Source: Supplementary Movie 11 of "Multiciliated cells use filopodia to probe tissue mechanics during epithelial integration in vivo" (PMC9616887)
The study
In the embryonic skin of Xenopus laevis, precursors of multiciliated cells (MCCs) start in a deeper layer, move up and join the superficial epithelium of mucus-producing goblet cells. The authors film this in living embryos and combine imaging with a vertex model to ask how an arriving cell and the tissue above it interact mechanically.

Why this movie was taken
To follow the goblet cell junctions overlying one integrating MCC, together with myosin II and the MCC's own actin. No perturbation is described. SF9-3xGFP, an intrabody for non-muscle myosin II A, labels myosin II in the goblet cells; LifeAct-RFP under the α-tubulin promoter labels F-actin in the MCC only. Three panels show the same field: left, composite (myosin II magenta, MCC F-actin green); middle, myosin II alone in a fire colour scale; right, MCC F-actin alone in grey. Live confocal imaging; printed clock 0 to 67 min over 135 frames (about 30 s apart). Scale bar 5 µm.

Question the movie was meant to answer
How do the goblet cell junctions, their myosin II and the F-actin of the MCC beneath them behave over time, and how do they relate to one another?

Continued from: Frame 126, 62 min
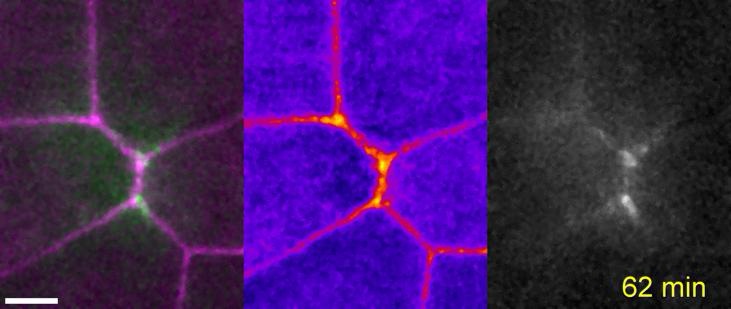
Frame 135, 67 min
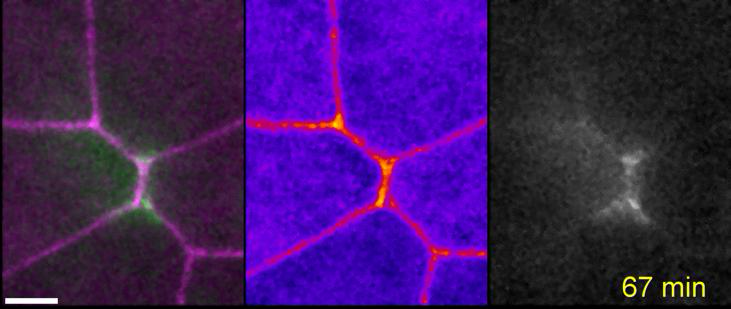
The MCC and goblet cells hold the chain in its contracted state: the lower central junction fluctuates between about 4 and 4.5 µm and ends near 4 µm, and the upper stays near 6 µm, with no lasting recoil. The middle and lowest vertices are thus converging toward a shared higher-order vertex, the kind of site where MCCs anchor in this skin (PMC12274442), although they have not merged. The MCC's F-actin keeps turning over meanwhile. An arm extends from the middle vertex along the side junction by 64 min, then retracts. The bar at the lowest vertex breaks up by 65 min, and by 67 min forked caps grip both ends of the lower junction, linked by fainter F-actin.

Goblet myosin II fills that junction into a thick, straighter band while the upper junction thins, so tension is probably now concentrated between the two gripped vertices. At the lowest vertex, myosin again outlines a narrow gap beside the outer junction, where MCC F-actin is brightest. This modestly strengthens my suggestion of early separation, but it remains at the resolution limit.

The movie ends with the lower junction less than half its starting length, the upper about two-thirds, and no established apical opening. Goblet contractility and MCC pulling probably cooperate, though correlation alone cannot separate them.

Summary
The goblet cells form a sealed, tense sheet whose myosin II-lined junctions pull on shared vertices. The MCC probes these from below with F-actin protrusions that it rebuilds within a minute or two. At 0 min the two central junctions were each about 9 µm long, and F-actin contacts at first produced little lasting change.

The goblet sheet then remodelled selectively and in steps. The upper junction shortened mainly from 10 min, to just over 5 µm by 36–40 min, as myosin II filled it and then gathered into foci. It later relaxed to about 6.7 µm and ended near 6 µm. The lower junction shortened from 9 to about 7 µm at 23–28 min and partly recovered. It reached just under 6 µm by 49 min, slipped back to about 6.5 µm at 52–53 min, then fell to just over 5 µm by 57 min and about 4 µm by 67 min. Meanwhile the MCC moved its grip among the vertices and finally capped both ends of this junction, while goblet myosin II thickened along it. The MCC's grip and goblet contractility probably cooperate, bringing vertices together toward a shared higher-order vertex, the kind of site where MCCs anchor (PMC12274442). The vertices did not merge and no apical opening was established, so emergence itself was not seen.

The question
The movie answers this partly. It clearly shows that goblet junctions above the MCC shorten unevenly and in pulses, while MCC F-actin turns over at their vertices (compare 0, 28, 40, 53 and 67 min). Goblet myosin II is denser on the shortened junctions than on their outer neighbours, most clearly on the upper junction by 36 min and the lower by 67 min; early on, the upper junction mostly kept its myosin while outer junctions lost theirs.

The coupling is loose. The F-actin wedge at 46 min brought no immediate shortening, and the upper junction relaxed after 40 min while still rich in myosin. Across the movie, F-actin brightness at a junction or its vertices does not reliably predict its shortening. On the upper junction myosin density tends to rise a minute or two after shortening, so it may partly be a response or simple concentration. Myosin preceded shortening at 60–62 min, but at 53–57 min it fell as the lower junction shortened under a brightening MCC grip. One unperturbed cell cannot show which drives the other.

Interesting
First, both junctions gave back some length: the upper after 40 min, the lower at 28–31 and 50–53 min. Only the lower then ratcheted down. The middle vertex may be in a tug-of-war, with only some contractions stabilised by junction removal; in Drosophila, contracting junctions that lack a membrane-trafficking ratchet re-lengthen in this way (PMC5589913). I am confident of the lengths but not the mechanism. Laser cuts of each junction, with cadherin imaging, would test it.

Second, the MCC sent short-lived protrusions off the junctions, beneath flanking goblet cells (the wedge at 46 min, the focus at 49 min). They may sense the apical cortex or search for other vertices. I am moderately confident; imaging in depth with an MCC membrane marker, then blocking Arp2/3 in the MCC only, would test this.

Third, diffuse MCC F-actin beneath the goblet cell across the lower junction rises by 28–36 min and then fades, and from about 50 min it lies mainly beneath the cell bordering both central junctions. That cell's apical cortical myosin falls by about a quarter over 40–50 min, while the opposite cell's does not. Myosin also outlines a narrow gap at the lowest vertex at 62 and 67 min. The MCC may be rising off-centre and pressing on that cell's apex before opening the vertex. Confidence is low, because focus and resolution could explain both. Longer super-resolution imaging in depth with ZO-1 would test it.

